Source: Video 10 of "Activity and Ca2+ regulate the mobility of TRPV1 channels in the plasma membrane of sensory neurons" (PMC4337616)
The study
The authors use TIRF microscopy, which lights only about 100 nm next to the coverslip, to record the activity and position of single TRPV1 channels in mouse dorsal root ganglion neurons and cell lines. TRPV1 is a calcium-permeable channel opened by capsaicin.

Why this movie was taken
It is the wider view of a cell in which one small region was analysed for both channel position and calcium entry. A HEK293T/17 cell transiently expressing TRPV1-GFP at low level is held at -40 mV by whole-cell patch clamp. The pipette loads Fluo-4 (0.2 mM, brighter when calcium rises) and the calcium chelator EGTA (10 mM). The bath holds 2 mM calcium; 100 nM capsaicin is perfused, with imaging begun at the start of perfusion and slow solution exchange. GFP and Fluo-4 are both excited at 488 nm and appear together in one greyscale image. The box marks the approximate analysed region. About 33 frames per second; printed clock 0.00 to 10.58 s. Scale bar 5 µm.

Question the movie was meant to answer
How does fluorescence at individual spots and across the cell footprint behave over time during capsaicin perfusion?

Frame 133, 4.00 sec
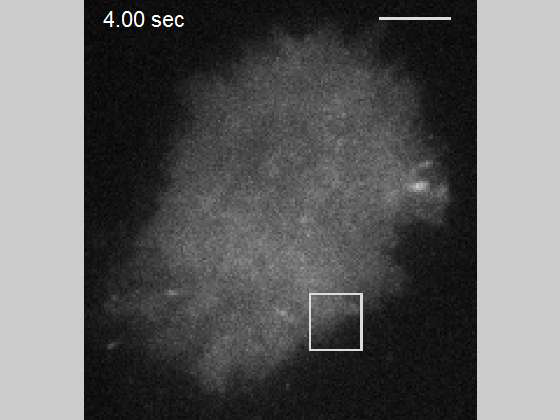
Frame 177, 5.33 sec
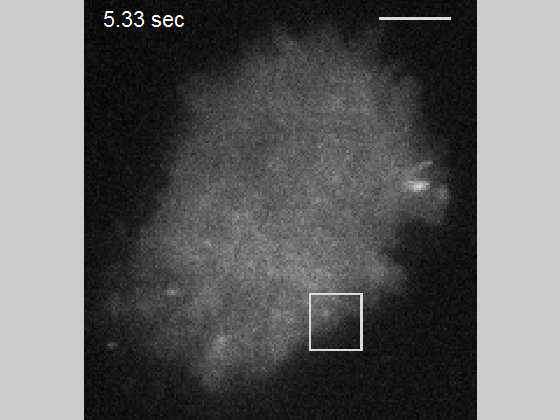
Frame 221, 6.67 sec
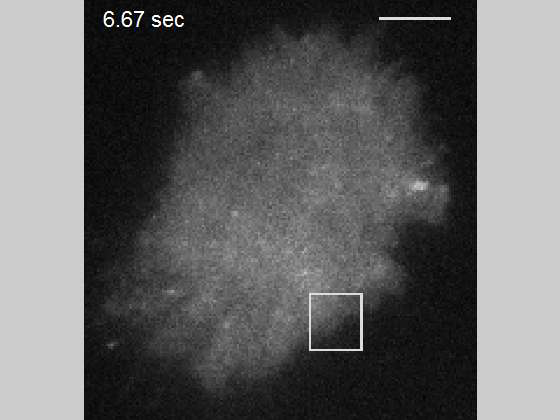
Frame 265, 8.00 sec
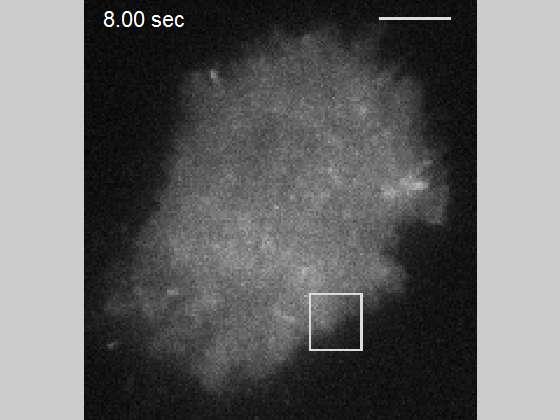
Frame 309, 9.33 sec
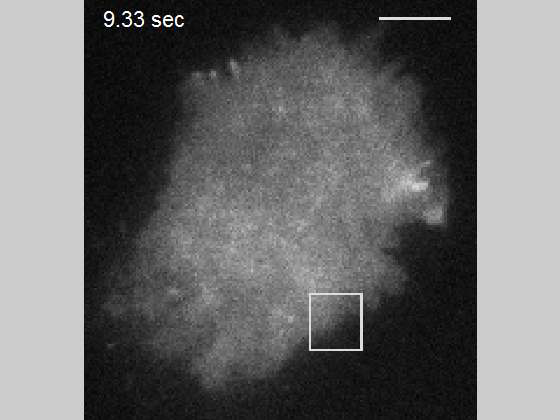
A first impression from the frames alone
An active calcium source appears to move about 0.5 µm inward during one burst. Seen in frames: the edge in the box lights in a short burst (about 6.34-6.64 s) and a longer one (about 6.97-8.0 s). During the longer one a bright point within a wider glow shifts inward. Inference: a conducting TRPV1 channel can move laterally while long-lived marginal sites stay put, so mobility and gating may be partly independent, or different channels may be anchored differently. GFP and Fluo-4 share the image, so a second channel opening further inward could mimic movement.

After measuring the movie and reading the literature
A calcium spot shifts inward during one burst
In one cell, one calcium spot at the edge shifted about 0.4 µm inward in under a second; the paper already presents this event as a channel drifting while open, but the pixels alone cannot rule out several fixed channels opening in turn.

The shift is real, and it is the event this movie was made to show. Whether one moving channel causes it is likely but not settled by these pixels.

This is one burst in one cell. Calcium fluorescence at the boxed edge flares at 6.34-6.64 s with a steady centre, then at 6.97-8.0 s with a centre that travels about 8 pixels, 0.41 µm, inward. The cell drifts by 0.15 px or less, three of three usable static sites do not share the move, and immobile sparklets in two of two control movies hold still. The bright core and its halo move together.

The reader's stated refutation was that fixed sources of changing brightness fit as well. It is partly met. Two fixed sources with free brightness match one moving source (10609 against 10597), although true on/off pairs were far from the data in simulation. Three fixed sources fit better than a moving one (9441). Most of that comes from a steady glow near (336,318), which a moving source can also be given (9724). Yet three fixed sources still beat a curved moving source plus that glow by 184, where simulated moving sources gave +101 to +107 and simulated fixed ones -235 to -413, three runs each. The real value falls between, nearer the fixed case, and no model fits to the noise. Even the stationary short burst prefers two sources, so counting sources here is unreliable.

In favour of motion, the fixed fits need one source to fade smoothly as the other grows, which is unlike channels that switch on and off. A compact spot remains at the end point after the burst. The GFP spot I hoped to follow through the dark gap is not above noise, so the label's continuity rests on the authors' tracking. The local edge test was uninformative.

The source paper reports the event directly. Figure 5 shows the same short burst, gap, long burst and moving track, the Video 10 legend says the box is that region, and Video 9 matches in time (r = 0.91) and moves 0.45 µm. Its text concludes that mobile sparklets co-diffuse with TRPV1-GFP. It also shows immobile and moving sparklets and that activity with calcium tends to slow channels, which qualifies the idea that gating and mobility are independent. Later TRPV1 tracking cites the moving sparklets. What remains is a technical caveat, not a finding.

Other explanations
(1) Two or three nearby fixed channels opening in overlap or in turn, near (328,327), (324,320.6) and (336,318.6): about 25%. Best fit of all models tried; needs graded, complementary amplitudes, which is the argument against. (2) A moving channel plus a second channel or static glow: part of the favoured family, since a static component is needed; the brightness peak near frame 245 and the glow fit it. (3) Local membrane or edge movement, or uneven footprint: about 7%. Cell drift is excluded, but my edge profile beside the box was uninformative: two of three profiles ran off range and the third is mixed with the spot (edge +2.0 px in frames 232-251, back to -1.0 in 252-264). (4) Dye spread alone: about 3%; the core moves too.

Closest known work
PMC4337616 (source, opened): the same event with the same explanation; nothing biological is left as new. What is added here is only that a several-fixed-sources model is not excluded by the pixels. PMC8395219 (opened): HaloTag-TRPV1 tracking, three mobility states, slower soon after capsaicin; cites the source for moving sparklets; no simultaneous calcium in the passages read. PMC6685976 (opened): Piezo1 puncta diffuse at 0.067 µm²/s and cells show local flickers; measured separately in the passages read. PMC4357434 (abstract only): three TRPV1 populations differing in confinement.

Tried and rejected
First two-source fit with free widths beat the moving source (14806 against 15963), but its second source (sigma 18 px at the box corner) absorbed rising background; a background term and common width removed this. The short burst, meant as a one-source control, also fits better with two fixed sources (2132 against 2352 for one and 2322 for moving), so extra sources improve even a stationary burst; this weakens source counting in both directions. The faint spot in the dark gap (331,327), which looked like the GFP label carrying on, is not above noise (9.2 against a null maximum of 11.5), so I could not confirm GFP tracking through the gap. Box peak brightness was dominated by background. Video 9 overlay track positions were too jumbled to compare.

